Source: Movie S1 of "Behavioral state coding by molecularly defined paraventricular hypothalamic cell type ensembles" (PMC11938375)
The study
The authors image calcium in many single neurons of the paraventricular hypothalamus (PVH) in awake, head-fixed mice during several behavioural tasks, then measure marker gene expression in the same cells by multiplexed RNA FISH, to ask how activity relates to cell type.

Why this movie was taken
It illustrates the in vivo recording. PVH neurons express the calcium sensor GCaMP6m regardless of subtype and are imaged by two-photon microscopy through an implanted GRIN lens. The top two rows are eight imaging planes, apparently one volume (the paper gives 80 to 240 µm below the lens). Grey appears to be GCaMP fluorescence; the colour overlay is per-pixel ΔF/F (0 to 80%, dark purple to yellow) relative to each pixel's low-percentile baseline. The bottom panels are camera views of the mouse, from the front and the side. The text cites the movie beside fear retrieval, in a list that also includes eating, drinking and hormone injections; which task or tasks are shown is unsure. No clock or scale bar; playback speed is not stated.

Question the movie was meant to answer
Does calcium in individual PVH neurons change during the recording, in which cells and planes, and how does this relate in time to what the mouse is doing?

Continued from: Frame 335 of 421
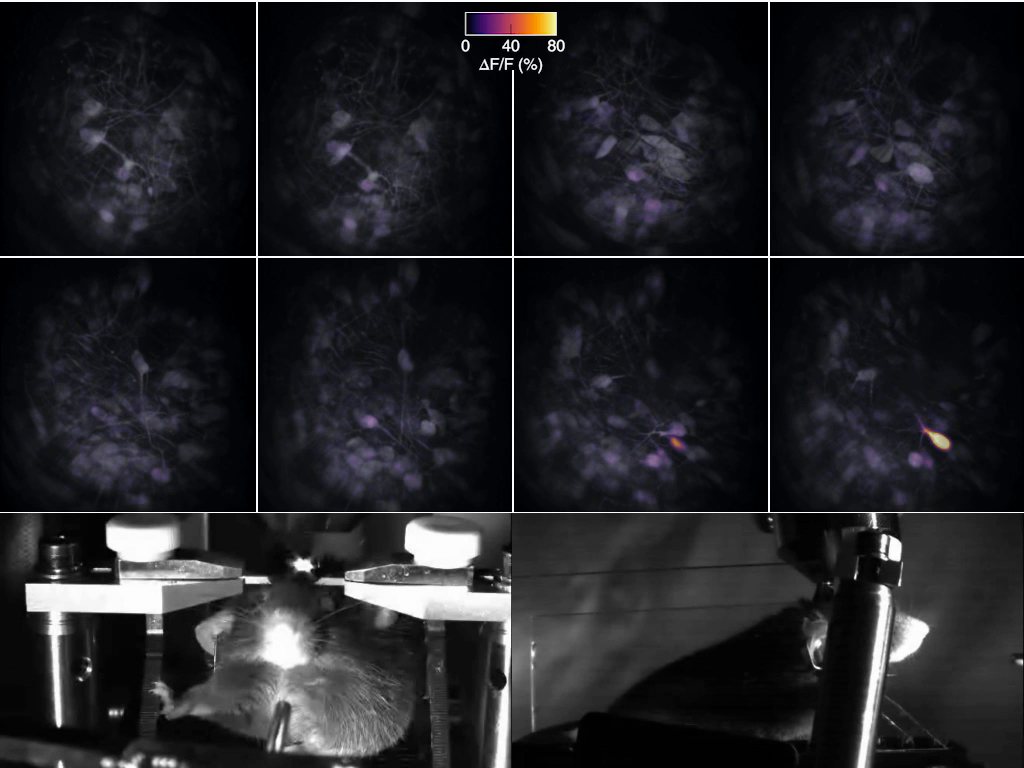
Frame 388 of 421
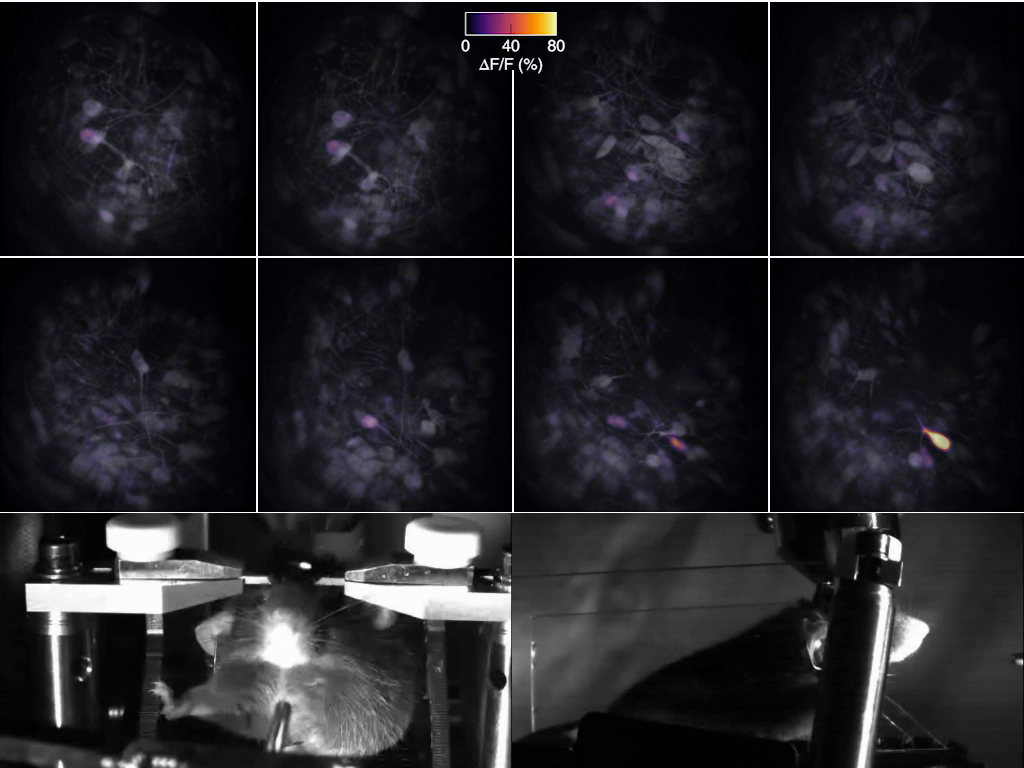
The PVH has settled into a mostly quiet state in which single neurons activate on their own. Clustered low somata keep clearing calcium in the third, fifth and sixth planes, and a deep soma beside the saturated neuron fades in the seventh. The early-recruited neuron at the head of the thick process instead gains calcium in the first two planes, fluctuating at roughly 15–25%, while the small soma beside that process dims. The central sixth-plane soma builds to about 25%, and a match strengthens in the seventh. A low third-plane soma, at the position of the one recruited when the spout arrived, rises only at the end.

The mouse stays still with the spout held away, so these rises have no visible trigger. Intrinsic excitability or private synaptic input probably drives them. Because cells recruited at spout arrival can also activate without it, their earlier rises are weaker evidence for a response specific to the spout.

The lower eighth-plane neuron remains saturated. Its seventh-plane match is slightly lower but within its earlier fluctuation, consistent with continued firing.

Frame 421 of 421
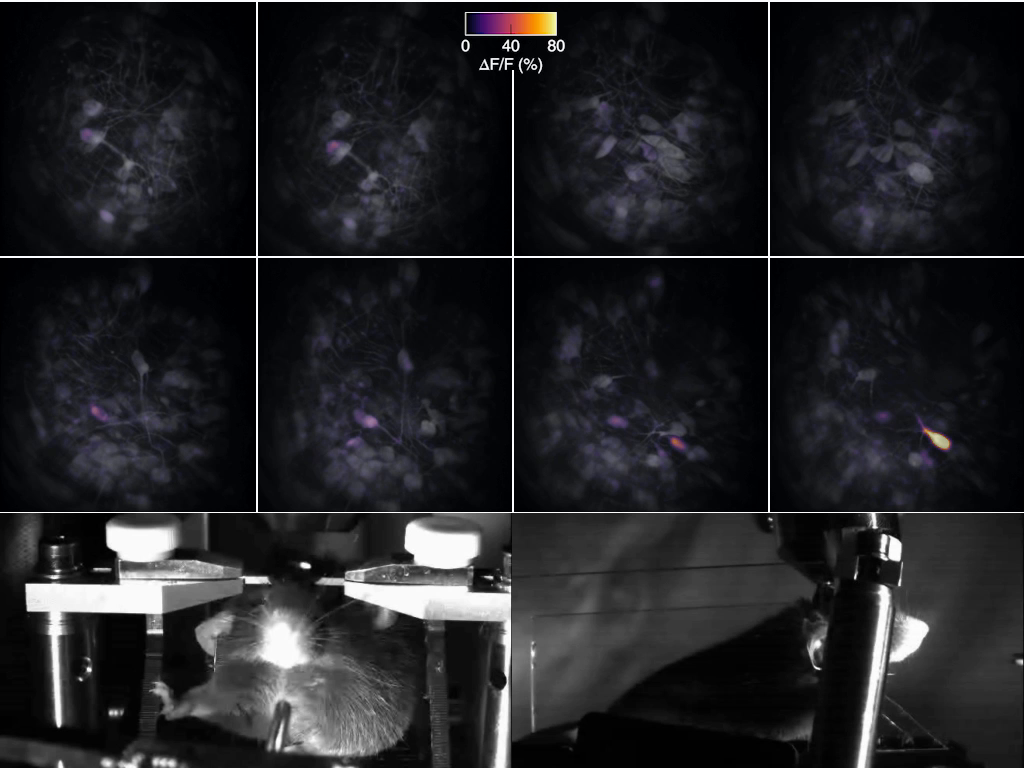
The PVH ends the recording mostly quiet, with isolated neurons still active and no shared response. The low third-plane soma loses its late gain almost at once, then returns weakly with its fourth-plane match before fading. Signal briefly reaches about 25% in an upper lateral structure in the third and fourth planes, then clears, as a short burst of firing or local dendritic input could produce. The early-recruited neuron of the first two planes repeatedly rises and falls, reaching about 35–45% at its highest, probably reflecting intermittent spiking.

The central sixth-plane soma climbs to about 40% and ends near 25%. A signal beside its upper edge strengthens late, matching a clearer fifth-plane soma at about 30%. An adjacent neuron becoming active fits, but a small axial shift could contribute.

The lower eighth-plane neuron remains saturated although the mouse is still, the spout away and the marker off. None of these visible events is needed to maintain its calcium, so tonic drive or intrinsic firing is likely. The movie shows cell-specific changes, but one marked period and one spout visit cannot establish what caused them.

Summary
PVH neurons convert sensory, internal-state and local inputs into hormonal and autonomic output. Calcium entering as they fire raises GCaMP6m fluorescence, so ΔF/F reports a slow, smoothed trace of spiking. Early on, only scattered neurons are active, notably a deep cell or cluster in planes six to eight (frames 1–75). When a rod, in effect a drinking spout, reaches the mouth and the mouse starts licking (75–81), somata, dendrites and neuropil gain calcium in all planes. The signal peaks at about 83–89, passes between cells, and shrinks unevenly as licks become sparse (95–147). When a marker appears (148–195), the mouse becomes still and does not lick, yet PVH calcium climbs again to about the same level by 157–163; dendritic signal then fades while a compact group of low somata ramps. Most active cells lose calcium within a dozen frames of the marker's end. Spout withdrawal (273–274) brings a small, brief rise and then a fall to near baseline by about 286. One eighth-plane neuron stays at the top of the scale to the end.

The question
The movie answers this well for when and where, but not for why. Calcium changes in individual neurons in all eight planes (compare 1, 81, 147, 157, 208, 288). The PVH rises twice, in opposite behavioural states: first with licking and body movement (76 onward), then with immobility (149–163), when snout motion drops to about a quarter of its previous level. Movement cannot explain the second rise. Neurons also differ between events: the low somata that ramp to about 80% by 195 were near 10–15% at 81, and a neighbour strong at 81 stays low during the marker. No tongue contact is visible from 148 until the spout leaves, which fits a fear cue suppressing licking, as shock-paired tones do in other work [PMC8831648]. But the marker is unlabelled, clear licks had ended about ten frames earlier, and there is one trial. Brain motion is hardest to exclude at 76–81 and 273–274, because the grey anatomy is a fixed reference image that cannot show displacement. Cell identity is not shown.

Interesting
The lower eighth-plane neuron is silent during the first licking, flickers from 118, and reaches the scale ceiling at 149, one frame after marker onset. It never leaves, outlasting marker and spout. It may hold a lasting state: in other work, the aversive memory in PVH CRH neurons outlasts the behavioural response [PMC10739955]. Calcium overload or cell stress is a real alternative. I am confident of the timing, not the cause. Repeated cues, with a later session and FISH in the same cell, would test both.

After licking stops, the PVH still holds a plateau while the spout is present, and loses it within about ten frames of withdrawal (274–286). This suggests that availability or expectation, not drinking itself, sustains part of the activity. Confidence is moderate, with one withdrawal; moving a dry spout in and out, with and without cues, would test it.

The fifth plane's long-process neuron brightens first in its process, twice (95, 157), while its soma lags; later its soma outlasts it. This may show local synaptic calcium, or just faster kinetics in thin processes. Confidence is moderate because neuropil overlaps. Faster imaging with sparse labelling and a glutamate sensor could separate these.

